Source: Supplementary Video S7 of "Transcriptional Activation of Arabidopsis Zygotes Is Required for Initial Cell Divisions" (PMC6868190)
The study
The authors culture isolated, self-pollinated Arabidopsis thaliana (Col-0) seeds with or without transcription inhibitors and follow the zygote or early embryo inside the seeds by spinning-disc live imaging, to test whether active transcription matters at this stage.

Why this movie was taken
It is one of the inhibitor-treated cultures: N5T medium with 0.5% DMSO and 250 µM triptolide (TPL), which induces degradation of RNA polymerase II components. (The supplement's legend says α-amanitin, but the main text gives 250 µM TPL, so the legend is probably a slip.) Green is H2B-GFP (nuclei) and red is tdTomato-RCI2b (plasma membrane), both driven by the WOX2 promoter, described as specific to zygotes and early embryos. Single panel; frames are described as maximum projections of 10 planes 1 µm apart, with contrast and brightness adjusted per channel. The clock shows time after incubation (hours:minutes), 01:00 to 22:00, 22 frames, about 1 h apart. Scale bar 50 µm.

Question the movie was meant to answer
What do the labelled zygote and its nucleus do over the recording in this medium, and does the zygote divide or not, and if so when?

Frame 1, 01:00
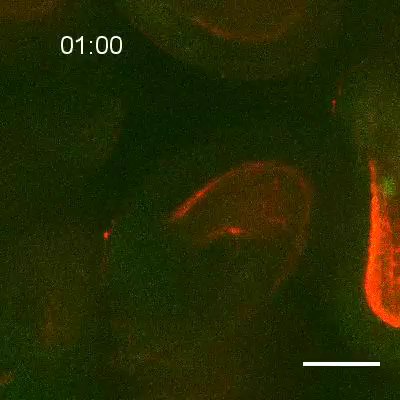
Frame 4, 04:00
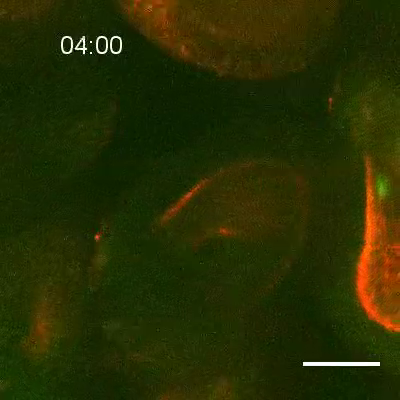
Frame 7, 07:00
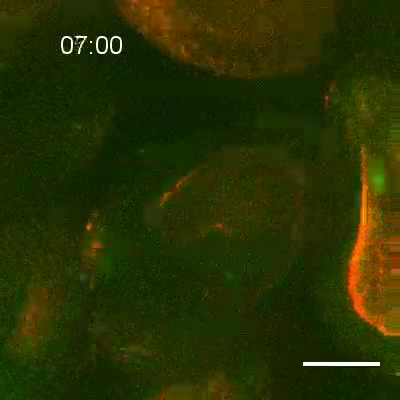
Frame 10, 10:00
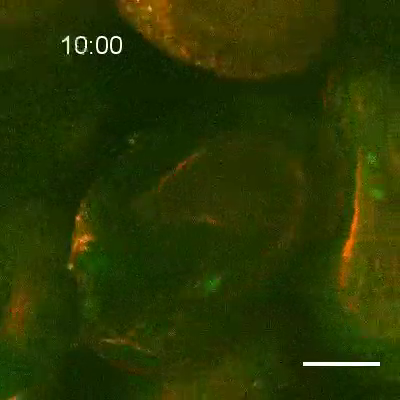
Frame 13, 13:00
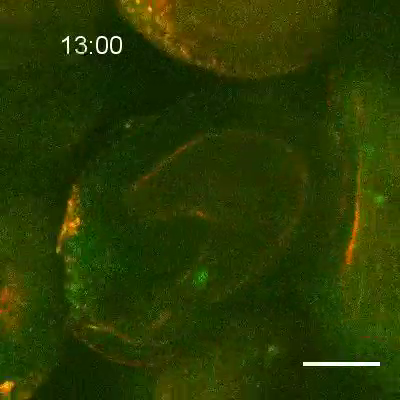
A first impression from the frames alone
A zygote in triptolide appears to divide between 08:00 and 09:00. Frames: one H2B-GFP nucleus, already longer along the neck at 07:00-08:00, becomes two at 09:00. They lie on the neck axis, about 15 µm apart, and about 24 µm apart by 10:00. The neck wall hardly moves. Inference: this is the first zygotic mitosis completed after eight hours in a drug meant to deplete RNA polymerase II, so late mitotic entry may run on stored transcripts, or depletion may be incomplete at 250 µM. Caveats: the mitosis falls between hourly frames, no crosswall is seen, compression blurs this edge, and the sac outline changes at nearly the same time, so a focus shift could reveal a second nucleus.

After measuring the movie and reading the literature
Neighbouring zygote seems to divide in triptolide
In a movie shown as an example of a zygote arrested by the transcription blocker triptolide, one other zygote at the picture's edge probably divides its nucleus once, about 8 to 10 hours into the culture, as the paper's own counts say most surviving embryos at this dose do.

What is not tested comes first. This movie cannot say whether a wall formed, how much RNA polymerase II was left, whether the drug reached this seed, or how old the zygote was. One zygote and one event are counted.

The featured central zygote keeps one nucleus, as Fig. 3e says. In the seed cut by the right edge, one H2B-GFP nucleus lies in the neck to 08:00. Two are seen at 09:00, about 14.5 µm apart, and at 10:00, about 25.5 µm apart. The 09:00 frame is weak, because half of that region is copied by the codec from 08:00; the 10:00 frame is freshly coded and shows both. From 08:00 to 10:00 the walls shift by 0 to -5 px in y, while the two spots lie 22 px above and 16 px below the old nucleus. A moving seed cannot do that. A tilt or focus change that hides one nucleus and shows others remains possible, and the upper spot fades after 10:00 and is lost by 15:00. I first relied on the old site going dark; that fails its own control, since it also happens in S6 when an undivided nucleus drifts.

Of five other movies, three show the split: S8 at the same dose, S10, and the DMSO control S5. Two do not: S6 and S9. In the two inhibitor movies where the split itself can be followed, spacing starts at 12-13 µm and reaches about 27 µm. I put nuclear division of this one zygote between 08:00 and 10:00 at about 82%. That it is the first division, and completed by a wall, is inferred. The claimed lengthening beforehand is too small and too smeared to use.

The wider interpretation goes further than the evidence. 'Late' is measured from the start of culture; the control cycle has a median of 7.75 h, and the S5 control shows two nuclei only at 06:00. A zygote far through its cycle when treated, or poorly reached by drug, would suffice. Stored transcripts are neither shown nor excluded.

The general result is in print. In the source paper, 43 of 63 surviving embryos at 250 µM divided at least once and 20 arrested (Table S1; Fig. 3j,k), Fig. 3f shows one, and the Discussion notes limited drug access. What is left as new is only that the movie chosen to show arrest appears to contain an unremarked neighbour that divides. It is a small caution about variation within one dish, with no new mechanism. Raw stacks from 07:00 to 11:00 would settle the event.

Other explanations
1) Focus change or tilt hides the mother and reveals other nuclei, or adds a second one (about 12%). For: the sac base is lost at 07:00-10:00, neck and outline shift unequally (-5 and 0 px), upper spot clear in only two frames. Against: two spots leave the old position oppositely by 16-22 px, and spacing grows as in S8 and S10. Needs the raw stacks. 2) Compression (about 3%). For: half of the 09:00 nucleus box is copied. Against: 10:00 is freshly coded (0.09 copied) and still shows both; lower spot persists to 22:00. 3) Fragmentation of one nucleus in a dying, undivided cell (about 3%). For: sac label and upper spot fade. Against: two compact axial bodies at mitotic spacing. Given a division, cause: cell already far in its cycle at treatment, or poor drug access (favoured, inference; the authors raise access), or stored transcripts (not excluded). None tested.

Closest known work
Nearest, opened: PMC6868190, the source. Same line, drug, dose and movie; reports that 43/63 surviving embryos at this dose divide, and discusses access. Left as new: only that one unremarked neighbour in the 'arrested' example movie is such a case. PMC7070050 (opened by keyword): egg/zygote/embryo transcriptomes; finds both inherited transcripts and de novo transcription shaping the two daughter lineages; the passages read contain no inhibitor test of division. PMC13062709 (opened by keyword): imaging review; nothing found on transcription inhibitors. Not opened: PMC10095797, PMC10739889 (untreated zygotes), PMC12201997 (rice). Pol II RNAi delaying embryogenesis and the 2019 zygote transcriptome are known only through citation in the source.

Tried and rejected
Fixed mother-site contrast: 44 to 1 to -9 in S7, but fails its negative control S6 and precedes the split in S5; no longer decisive. Wall registration for 08:00-09:00: dy 0, but partly frozen by codec copying, so 08:00-10:00 is used. Landmark registration over longer spans is poorly defined (ranges up to 15 px; one fit at the search limit) and unused. Whole-field phase correlation misses the 17:00-18:00 shift; local registration finds it (-23 to -26 px). Pre-division elongation: dropped. Summed intensity as DNA content: dropped. Automatic S9 peaks: a split label within one nucleus at a few frames (13:00, 16:00, 18:00, 19:00) and a second strong spot from 17:00 at the seed's outer, brightly labelled margin, which a check shows is not a second zygote nucleus.

